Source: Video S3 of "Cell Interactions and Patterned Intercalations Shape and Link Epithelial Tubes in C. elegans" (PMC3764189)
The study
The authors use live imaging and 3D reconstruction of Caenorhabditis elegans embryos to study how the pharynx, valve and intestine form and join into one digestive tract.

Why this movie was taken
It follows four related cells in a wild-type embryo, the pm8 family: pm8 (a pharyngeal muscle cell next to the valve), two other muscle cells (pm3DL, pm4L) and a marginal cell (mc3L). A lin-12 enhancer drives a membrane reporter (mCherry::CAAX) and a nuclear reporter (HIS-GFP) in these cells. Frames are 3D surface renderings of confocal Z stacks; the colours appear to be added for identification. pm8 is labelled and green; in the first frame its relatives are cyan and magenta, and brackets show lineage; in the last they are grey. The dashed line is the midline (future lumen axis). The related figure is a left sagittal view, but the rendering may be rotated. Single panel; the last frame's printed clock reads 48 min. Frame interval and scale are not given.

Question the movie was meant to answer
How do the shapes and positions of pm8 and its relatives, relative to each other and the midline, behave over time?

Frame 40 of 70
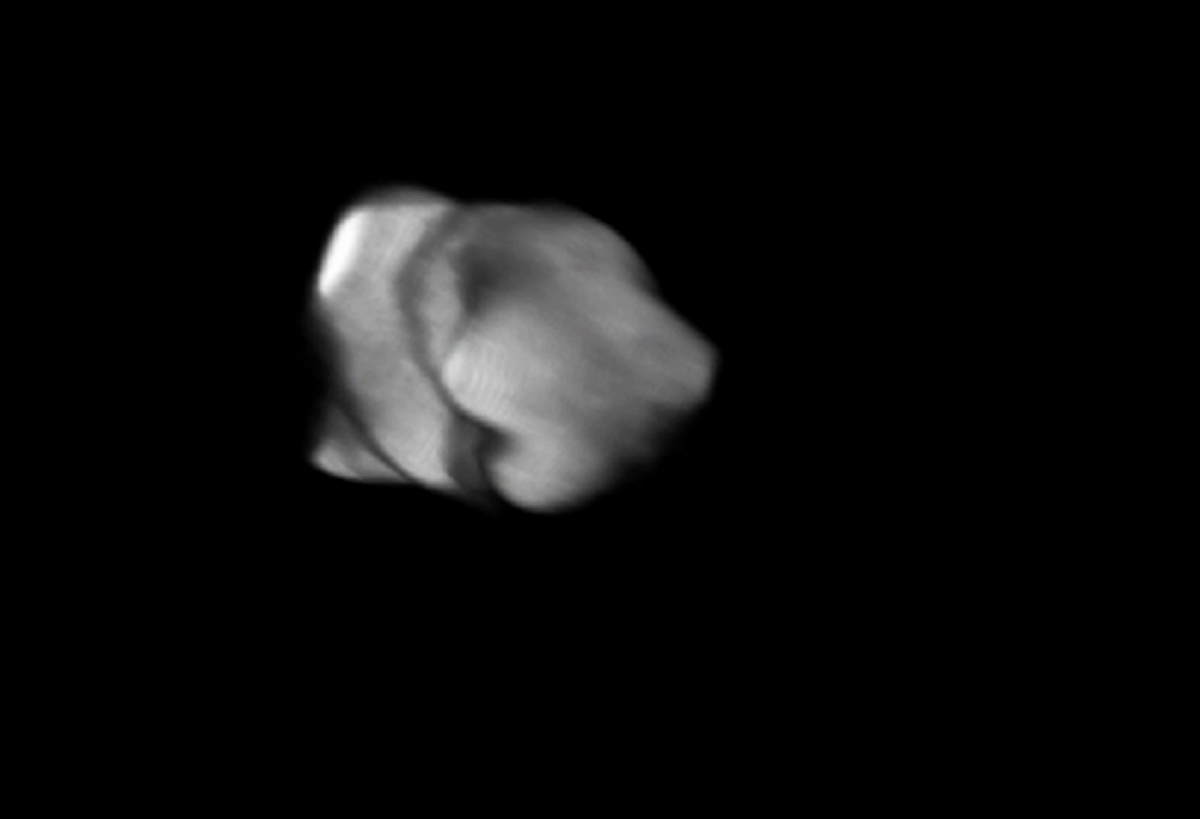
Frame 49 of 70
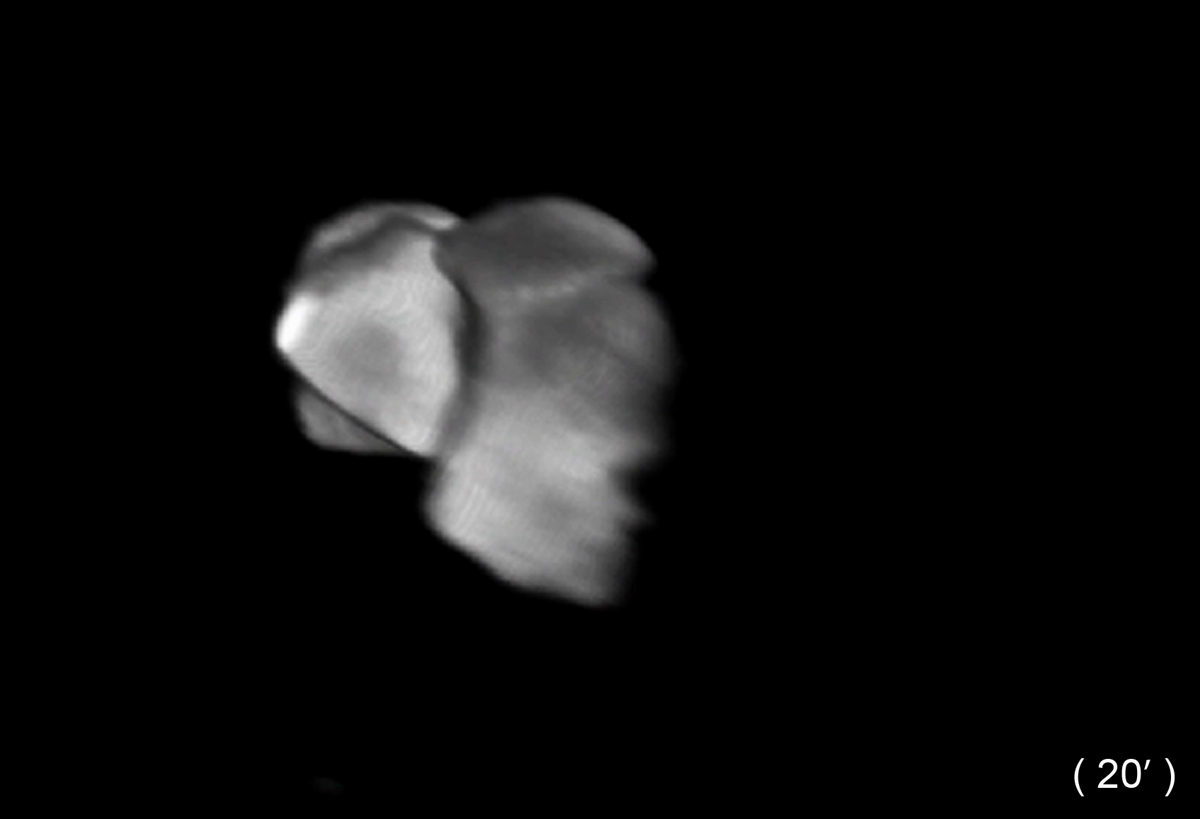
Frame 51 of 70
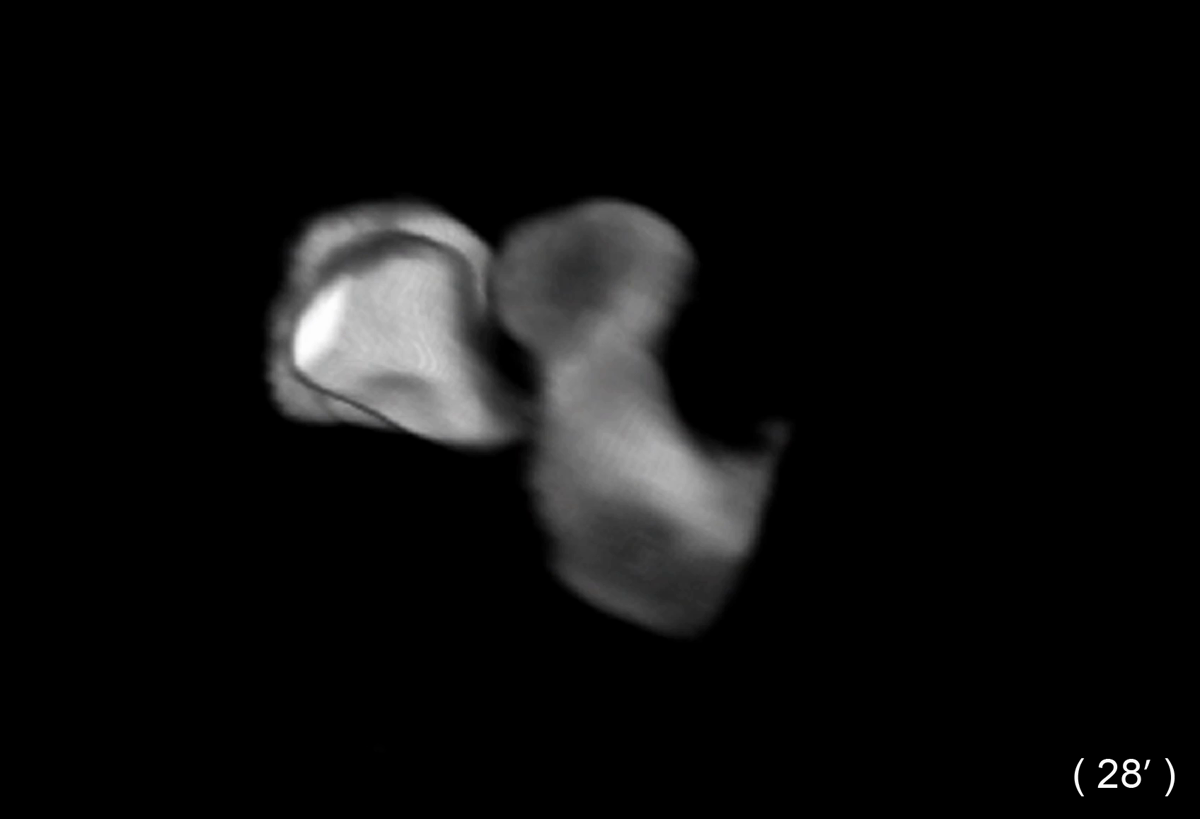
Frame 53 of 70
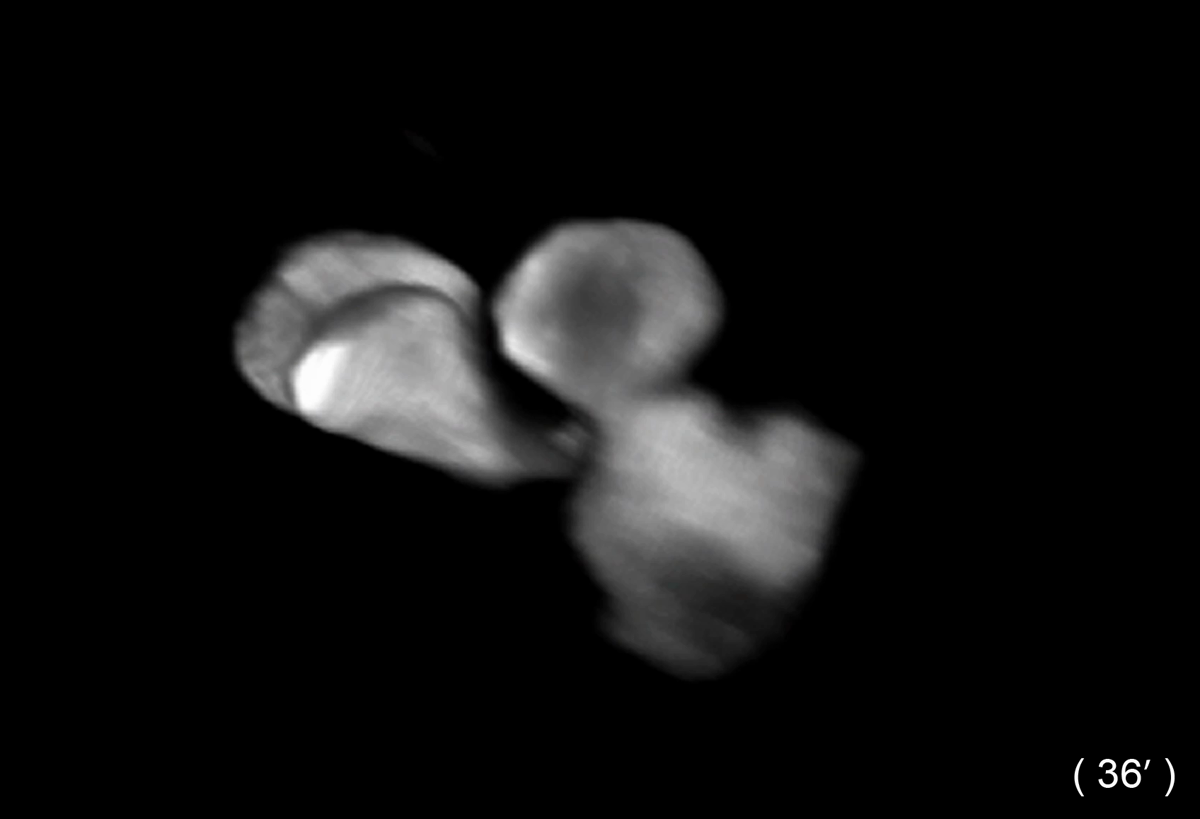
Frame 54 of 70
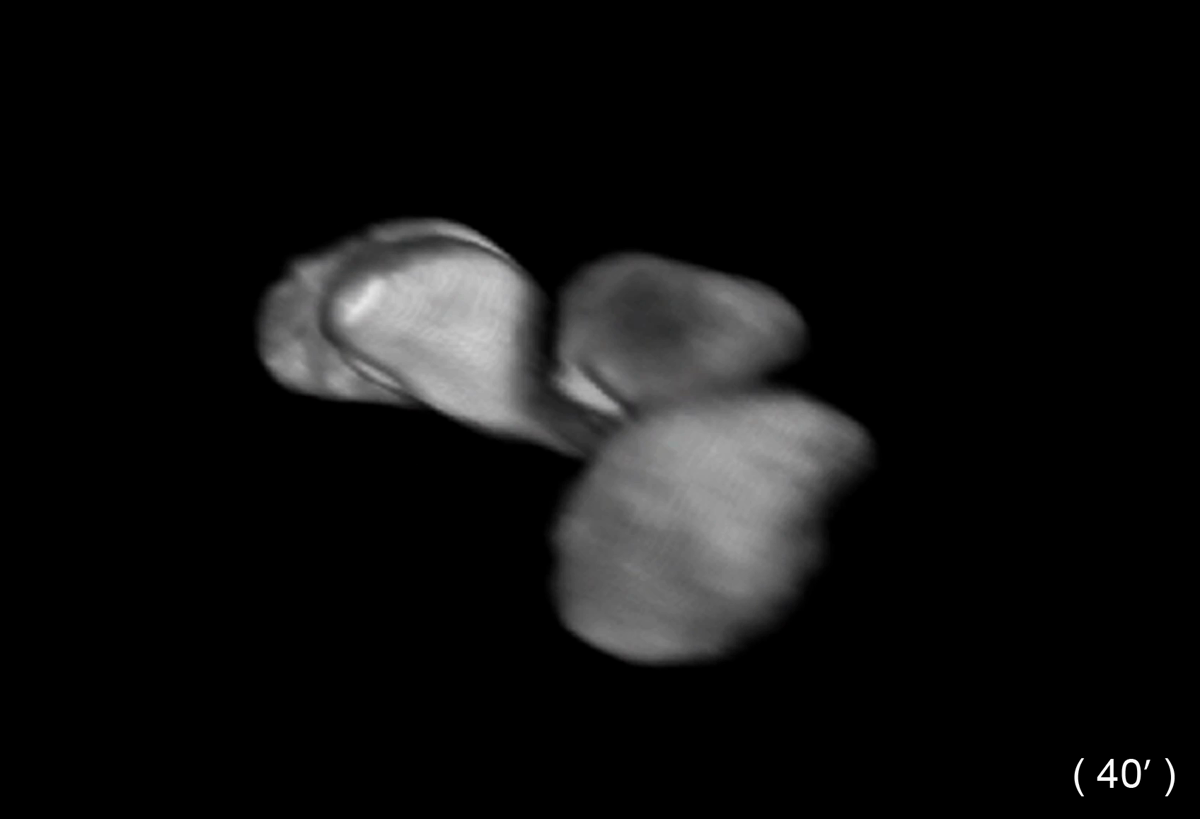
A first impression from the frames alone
Pm8 relocates across the midline in a short burst, after a separate reshaping phase. Frames: from 0 to about 8 min the notch between pm8's left lobe and midline foot fills into a blunt face, with no crossing. By 16 min a pointed front lies beyond the original line. By 20 min the front is broad and the dorsal-right tip has been lost. By 24 min the upper flank has narrowed to a waist. Relatives largely hold their places at first. Inference: this looks like a two-step behaviour, with a broad edge assembled first and the cell body then passing through, rather than a thin arm creeping around the outside. The path runs from dorsal-left toward ventral-right, close to the axis itself. pm8 may therefore cut through the posterior end of the primordium, possibly along an interface between pharynx and valve cells, and enclose the axis afterwards.

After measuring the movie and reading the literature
A throat cell wraps around the gut axis
In one worm embryo a throat-muscle cell stays near the future gut axis for about 12 minutes and then extends past it within one 4-minute interval, which is the start of the ring-wrapping that the authors already describe, and other embryos in the paper show a more gradual advance.

What could not be tested comes first. There is no midline or nuclear marker in these frames, sampling is every 4 min, and no other movie opened shows pm8 wrapping. So the rate inside the step, its cause and any checkpoint are untested. A test against the claim of a general burst also came out negative: two wild-type figure sequences show gradual advance.

The observation itself holds in this one embryo. Against the authors' dashed midline, pm8's front stays within about 8 px at 0-12 min and is 81 px beyond at 16 min. The step survives three thresholds. It then stalls (79, 73, 85 px to 28 min) and widens from 142 to 223 px by 24 min. The anterior relatives shift about 18 px over the same step, so drift contributes but does not explain it. The notch fills mostly by 4 min, earlier than the reader said. The dorsal-right tip is gone by 20 min and a waist appears at 24. Flat cell ends in the turned view suggest that the Z stack cuts off part of the cells, including the right end of pm8, so the tip and blunt face are less secure than the crossing.

The interpretation is half right. pm8 does pass between pharynx and valve cells and does enclose the axis. But it goes around the midline, not through it. In the one transverse sequence (Fig. 7B) pm8 is dorsal to the NMY-2 mark at 396-406 min, its left edge starts to pass it at 411, a broad crescent lies ventral to it at 416, and the ring closes by 426. In sagittal view (Fig. 7A) the arm is thin, already past the midline at 400 min, with the nucleus fully below only at 420. A broad front and a thin arm are two views of one flat sheet. The body therefore does not pass through behind a finished edge all at once; the arm leads by up to 20 min.

The paper states this path, cites this movie for it, and diagrams it. Two of the reader's proposed controls already exist in print: lag-1 mutants wrap normally, and laminin is reported to be required.

Counted, the hold and fast advance fit 2 of 4 wild-type sequences (this movie, Fig. 7B) and are contradicted in 2 (Figs 7A, S3B). What is left beyond the paper is a front-position curve for one embryo. I score it as an already reported event, of low interest.

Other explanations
1. pm8 passes through the axis between apical surfaces (about 3%). Missing test: a midline marker in this movie; it cannot be run. For: the projected front moves over the dashed line. Against: Fig. 7B crescent lies ventral to the mark, PAR-6 stays apical at the midline in Fig. 7E, path diagram in Fig. 6G. 2. Roll or drift alone (about 3%). For: relatives shift by about 18 px. Against: the front moves about 78 px with a change of outline. 3. Stack limit or opacity rendering shapes the blunt face and the tip (about 25% that it contributes; under 5% for the crossing). For: flat ends, slice-like fringes. Against: thousands of pixels cross. 4. A true two-step programme, edge assembly then passage (about 5%). For: the 12-min hold here. Against: early notch fill (mostly by 4 min), gradual advance in 2 of 4 wild-type sequences.

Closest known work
PMC3764189 (opened, the source) is the nearest and the only paper I opened: same cell, event, route and movie. Left as new: only a front-position curve for one embryo. Its reference 22, not opened and not found in the searches, is described in the source as proposing the process along laminin, wrapping and autofusion. PMC4817974 and PMC5127194 were listed, not opened: other tissues.

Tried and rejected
Drift or roll alone; threshold dependence; repeated or annotated frames (42-43 are annotated holds, 1-41 turn the view, 44-56 are distinct times); registration at 36-40 min (unstable); width profiles after about 24 min (neighbours enter the rows); Videos S1, S2, S4 as repeats; a general fast burst (Figs 7A and S3B are gradual).

